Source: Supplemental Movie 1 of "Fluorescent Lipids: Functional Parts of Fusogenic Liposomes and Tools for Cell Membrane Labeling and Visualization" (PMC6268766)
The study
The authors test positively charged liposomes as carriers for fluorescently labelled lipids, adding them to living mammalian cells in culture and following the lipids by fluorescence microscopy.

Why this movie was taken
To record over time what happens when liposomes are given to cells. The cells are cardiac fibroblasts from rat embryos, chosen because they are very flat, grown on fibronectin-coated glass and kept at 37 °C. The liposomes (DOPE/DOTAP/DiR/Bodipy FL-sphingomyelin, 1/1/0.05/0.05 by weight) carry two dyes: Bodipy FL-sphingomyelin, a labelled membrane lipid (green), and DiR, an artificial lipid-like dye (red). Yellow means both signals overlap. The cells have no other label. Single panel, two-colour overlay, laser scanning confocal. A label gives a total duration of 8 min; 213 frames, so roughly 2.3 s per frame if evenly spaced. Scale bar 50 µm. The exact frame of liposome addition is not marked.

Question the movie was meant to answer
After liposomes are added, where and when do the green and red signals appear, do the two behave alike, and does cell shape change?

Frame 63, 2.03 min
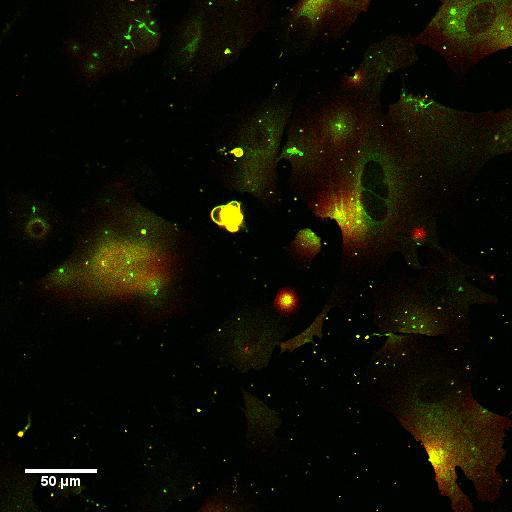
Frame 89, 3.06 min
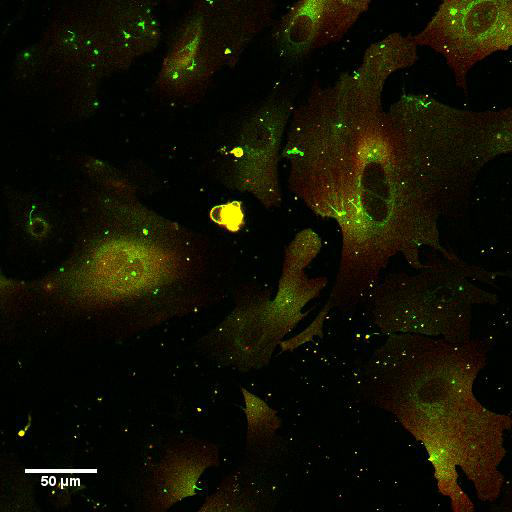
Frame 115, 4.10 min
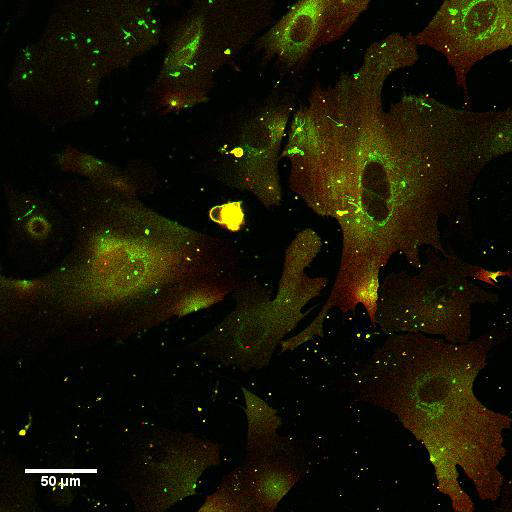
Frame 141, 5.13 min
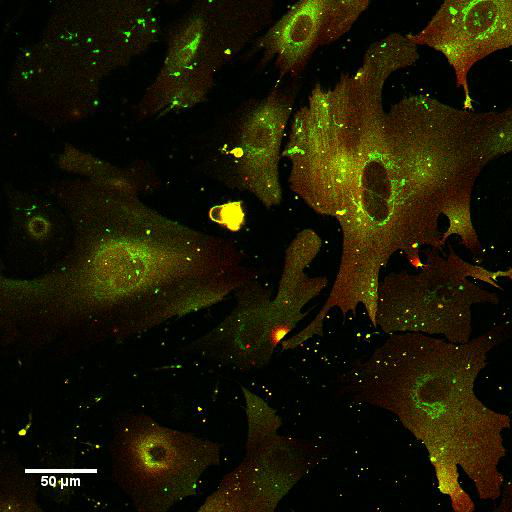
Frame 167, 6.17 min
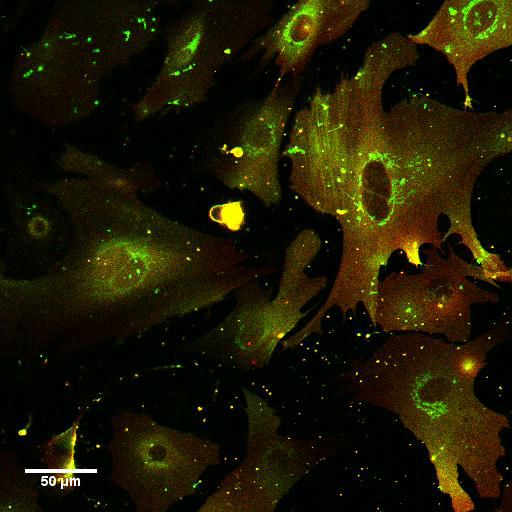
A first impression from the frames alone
The DiR-poor array partly coincides with two later fusion sites. Seen: faint radiating Bodipy FL-sphingomyelin threads are present on this side by about frames 86-92. A fusion then lands beside them at frame 98 and leaves a sphingomyelin-rich star by frame 103. Another fusion lands near the upper outer limb around frame 121, and DiR-poor puncta and threads are later prominent in both places. This weakens the notes' description of a far side without its own hits. Inference: there are two options. Local fusion may feed nearby internal membranes (ER contact sites, Golgi or mitochondria) with sphingomyelin analogue, or part of the array may be residue left at the surface after DiR drains away. The threads seen before frame 98 favour pre-existing organelles that then fill. Whether loading is local or cell-wide would say much about the route of entry.

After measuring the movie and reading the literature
Inner cell membranes fill without nearby fusions
A green-labelled lipid delivered by fusing liposomes slowly fills thread-like membranes already present around the nucleus; some fusions land beside these threads, but in the one cell that allowed a clean comparison, a part well away from any fusion filled just as fast as a part that had been hit.

Liposomes fusing with these flat fibroblasts release two dyes into the plasma membrane, and the green sphingomyelin analogue then gathers on fine threads around the nucleus. The first reader noticed two later fusions on or beside the threads of a binucleate cell and asked whether a fusion feeds the membranes beneath it.

The decisive tests, organelle markers, z-stacks and removal of surface dye, do not exist for this movie. What the threads are and how lipid reaches them is therefore inference.

The overlap is real, with corrections. One fusion begins at frame 96; the outer one at 115-116, not 121, and two smaller ones follow there. Three of these four start at bright dots already resting on the cell, so the green 'star' is largely a liposome remnant. The threads are older than the hits: the later pattern already matches frames 74-82 with r=0.70 beside the first site and 0.59 in the outer limb, against shifted nulls of 0.36 and 0.23.

Does filling follow the hits? Within this cell the answer is unclear. Growth sped up about threefold beside both hits. Near regions beat far ones in 4 of 6 testable fusions, only 1 of 8 shows an unusual distance effect, and local diffuse green did not predict later gain. No part of this array is truly hit-free: on rechecking, the bottom rim I had treated as unhit had a fusion 19 px away.

The cleaner test is one other cell, lower right. Its left arm stayed about 20 µm or more from every registered fusion through frame 181, while its lower lobe took a small hit at frame 41 and lay under 2.4 times more diffuse green. Both filled in step, reaching 0.60 and 0.59 of final pattern by frames 130-140 and 1.03 and 1.01 by 165-172. A large hit on the lobe at frame 188 produced no measurable gain, although glare may hide one. So in 1 of 1 cells that permit the comparison, a close hit was not needed. A third cell was only viewed; an arc there brightened after a nearby hit, which leans the other way.

The paper already supplies the main biology for this movie: within minutes the Golgi is saturated with the sphingomyelin analogue and the ER contains both dyes, and Fig. 3 shows the lower-right cell. Bodipy-sphingomyelin is independently traced to Golgi and ER. What remains is the hit-by-hit timing in two cells. I read it as known organelle loading with overlapping hits, and a local boost that is possible but unproven.

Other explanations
1. Local boost added to cell-wide loading (compatible with the best reading): about 35%. For: two adjacent accelerations; rho -0.53 at frame 115; 4 of 6 hits. Against: 2 of 6 hits the other way; only 1 of 8 stands out from pseudo-times; no tile-level link to local green; hit lobe and unhit arm fill alike in the control cell.
2. Strictly local feeding, no filling without a close hit: about 5%. Against: control left arm. Not excluded inside the binucleate cell, which has no unhit tiles.
3. Whole array is surface residue: about 7%. For: bright spots at (402,182), (428,164), (423,173) sit on docked liposomes, so those puncta probably are residue. Against: the threads precede these hits, outline the nucleus and grow slowly.
4. Bodipy brightening as DiR dilutes: about 10% contribution. Methods say no FRET; section 2.5 invokes Bodipy-DiR FRET for the cholesteryl ester. It would not alone draw the array.
5. Focus, drift or compression: about 5%. Drift is small. The late fall of the outer-limb match (0.93 to 0.17, frames 173-212) is unexplained, probably thread movement.

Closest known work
Nearest: PMC6268766 (source, opened). Same movie; reports Golgi/ER labelling by Bodipy FL-SM within minutes. Left as new: only the hit-by-hit timing in 2 cells, and that hit and unhit parts of one array filled alike in 1 cell.
PMC3807659 (passages opened): Bodipy-SM in CATH.a neurons moves from plasma membrane to endosomes and then to ER/Golgi-like membranes from about 15 min at 37 °C, via caveolae. Same destinations; C5 dye, other cells, no fusion hits.
PMC11947515 (passages opened): after cationic-liposome fusion, lipid marker is first in plasma membrane and later internal, depending on probe. No hit-by-hit analysis in the passages read.
PMC6669649 (searched; only reference entries returned): same group; nothing relevant seen.

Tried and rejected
Withdrawn: the bottom nuclear rim as an unhit control (hits 19 px away at frames 94 and 127). Its gain (0.35 to 0.57) is no longer used. Withdrawn: 'no clear hit within 26 µm of the control array'; a small hit at frame 41 is real and sits on the lower lobe, so the lobe and arm were measured separately.
Simple contrast was contaminated by hit glare, so a template match with hit cores cut was used. The first version kept other docked liposomes in C and gave weak pre-hit matches (0.31-0.35, null about 0.3); masking them gave 0.59. In the control, pre-fill matches at frames 30-50 are near null, so its pattern is shown only from about frame 55-70. The control arm sits in a small window with high nulls (0.46-0.55). Outputs of checks were cut; nothing is quoted from the missing parts. Third cell viewed only: an arc beside its nucleus brightens after a hit near frame 100, which leans towards local loading but was not measured.

